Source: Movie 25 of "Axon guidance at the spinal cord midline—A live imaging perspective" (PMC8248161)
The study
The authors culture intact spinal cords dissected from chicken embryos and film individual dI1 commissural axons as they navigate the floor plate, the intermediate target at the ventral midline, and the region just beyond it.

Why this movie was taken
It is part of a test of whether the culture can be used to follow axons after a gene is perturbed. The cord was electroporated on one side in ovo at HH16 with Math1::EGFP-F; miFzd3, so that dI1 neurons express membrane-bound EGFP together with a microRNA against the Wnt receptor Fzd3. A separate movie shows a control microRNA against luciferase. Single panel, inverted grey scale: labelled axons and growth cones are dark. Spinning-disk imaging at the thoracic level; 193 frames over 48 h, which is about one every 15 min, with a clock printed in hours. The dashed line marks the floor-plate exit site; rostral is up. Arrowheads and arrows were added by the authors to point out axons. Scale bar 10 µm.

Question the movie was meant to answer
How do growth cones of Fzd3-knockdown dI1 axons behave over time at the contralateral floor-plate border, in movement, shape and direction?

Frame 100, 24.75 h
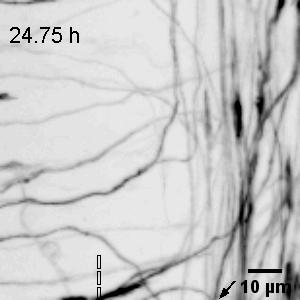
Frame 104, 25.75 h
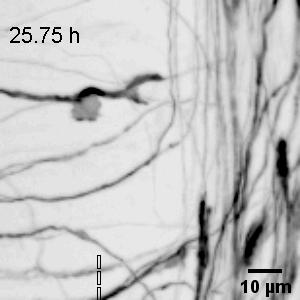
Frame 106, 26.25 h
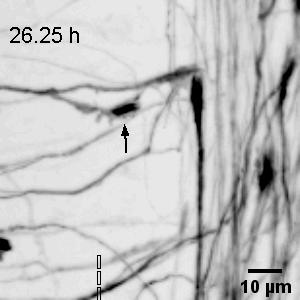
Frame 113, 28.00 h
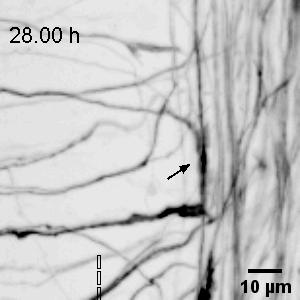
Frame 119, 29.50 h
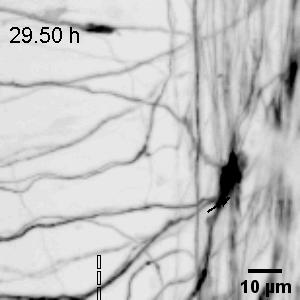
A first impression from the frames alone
A second cone emerges from a rounded lobe on a leading axon's shaft. Seen: a pale rounded lobe sits on the shaft at 25.75 h, a dense bar appears at its edge at 26 h, and by 26.25 h a compact spindle has separated, while the lobe is gone. Inference: a follower may ride the leader and let go on leaving the floor plate, or membrane left behind by the passing cone may produce a new branch. A branch would mean one Fzd3-knockdown neuron then sampled opposite headings.

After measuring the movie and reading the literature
A close follower axon lets go of its leader
In one filmed event, what looks like a second growth cone budding from an axon is more likely a second axon that travelled close behind the first, spread briefly into a rounded sheet about 8 micrometres wide, and then peeled off and turned tailward.

Commissural axons cross the floor plate in loose company, so when a second growth cone appears on an axon's shaft the question is whether the neuron has branched or a neighbour has been riding along. This is one event, and the decisive test, tracing both shafts to their cell bodies, cannot be made from a projection that never resolves the common shaft into two.

The first reader saw the event correctly. At 25.75 h a flat grey lobe about 8 µm wide sits on a bright shaft; at 26 h a dense bar lies along its edge; by 26.25 h the lobe is gone and a spindle has separated.

Two findings favour a neighbour. Two dense masses already occupied the track at 25.25 h, before the lobe, though they merge in the next frame, so linking them is my reading. And the fork is not at the lobe but 35-40 pixels behind it, sliding forward, back and forward again by up to 7 µm while an upright shaft nearby hardly moves. Adhering axon shafts zip and unzip in this way in olfactory cultures.

A third test is weaker than I first thought. Once the cones had passed, the common shaft carried a median 0.93 of the two arms' summed signal in 11 of 11 measurable frames, but only 0.47-0.60 in the three frames before. A pair known to be two shafts gave 0.54-1.03, and single shafts scattered widely. It is compatible with two axons and proves little.

The rear cone then turns caudally while the leader's shaft bends rostrally; the leader's tip is lost beside an ascending cone. Close following and then parting was also seen by eye in 2 of 4 other movies, one the luciferase control. A round sheet like the lobe appeared once, in that control, and became an ordinary cone within a frame. Nothing here points to the knockdown, and what causes the rounding is untested.

A true branch remains possible because dI1 cones often split, but those splits are reported to lose one arm, and both persist here.

The authors already mark this cone as turning caudally, report collective wrong turns, and show diverging neighbours in Figure 12b. What is left is a single well-framed case of a follower leaving its leader. I rate two axons at about 0.8. Two-colour labelling would settle it.

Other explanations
1. One neuron keeping two arms of a lagging lobe or split cone (about 0.16). For: 80% of dI1 cones split transiently in the floor plate; the front cone is itself forked at frame 104; the masses merge at frame 103; the common shaft is never seen as two. Against: the paper reports that one arm of a split retracts, while both persist here for hours; the fork slides and lies well behind the lobe.
2. Membrane left by the passing cone regenerates a cone (about 0.03, included in rival 1). Against: a rear dense mass pre-exists. One remnant on another shaft (frames 109-113) shrank without a visible cone, n = 1.
3. Chance overlap in projection (about 0.04). Against: the shafts share a path for about 50 px over hours and the fork slides.
4. Knockdown effect: not supported. A similar round sheet occurs in the control (n = 1), and so does close following then parting. Rates were not compared.
5. Splice or saturation artefact: rejected for the lobe (unclipped grey, no repeated frames).

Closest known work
Nearest opened: PMC8248161 (source): same movie, caudal turns, collective fasciculation, transient splits. What remains: this one close follower separating from its leader and turning caudally, and the brief round sheet.
PMC5478281 (opened in passages): axon shafts zip and unzip, vertex speeds 0.3-2 µm/min, in mouse olfactory cultures. Same: a sliding fork between unbranched axons; my largest step is about 0.4 µm/min. Differs: tissue, no guidance choice.
PMC3639936 (opened in passages): chick dI1, finds no guidance interaction between left and right populations; does not film same-side followers. It cites Bak and Fraser 2003 on pioneers and followers in commissural fascicles, which I did not open.
PMC5779225 (abstract only): randomised post-crossing turning after other manipulations; no pairs followed.
PMC2278142 (abstract only): axon-axon interactions guide zebrafish nucMLF axons.

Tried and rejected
Disc and lobe detectors found mostly ordinary cones, and the second missed frame 104 in its top hits; not used for counts. The first signal tests were repeated with a narrower window and two controls; the positive control was poor, so I downgraded that argument. Fork positions after about frame 121 were too often lost. Searches for branches from remnants and for cones wrapping round cells gave nothing closer.

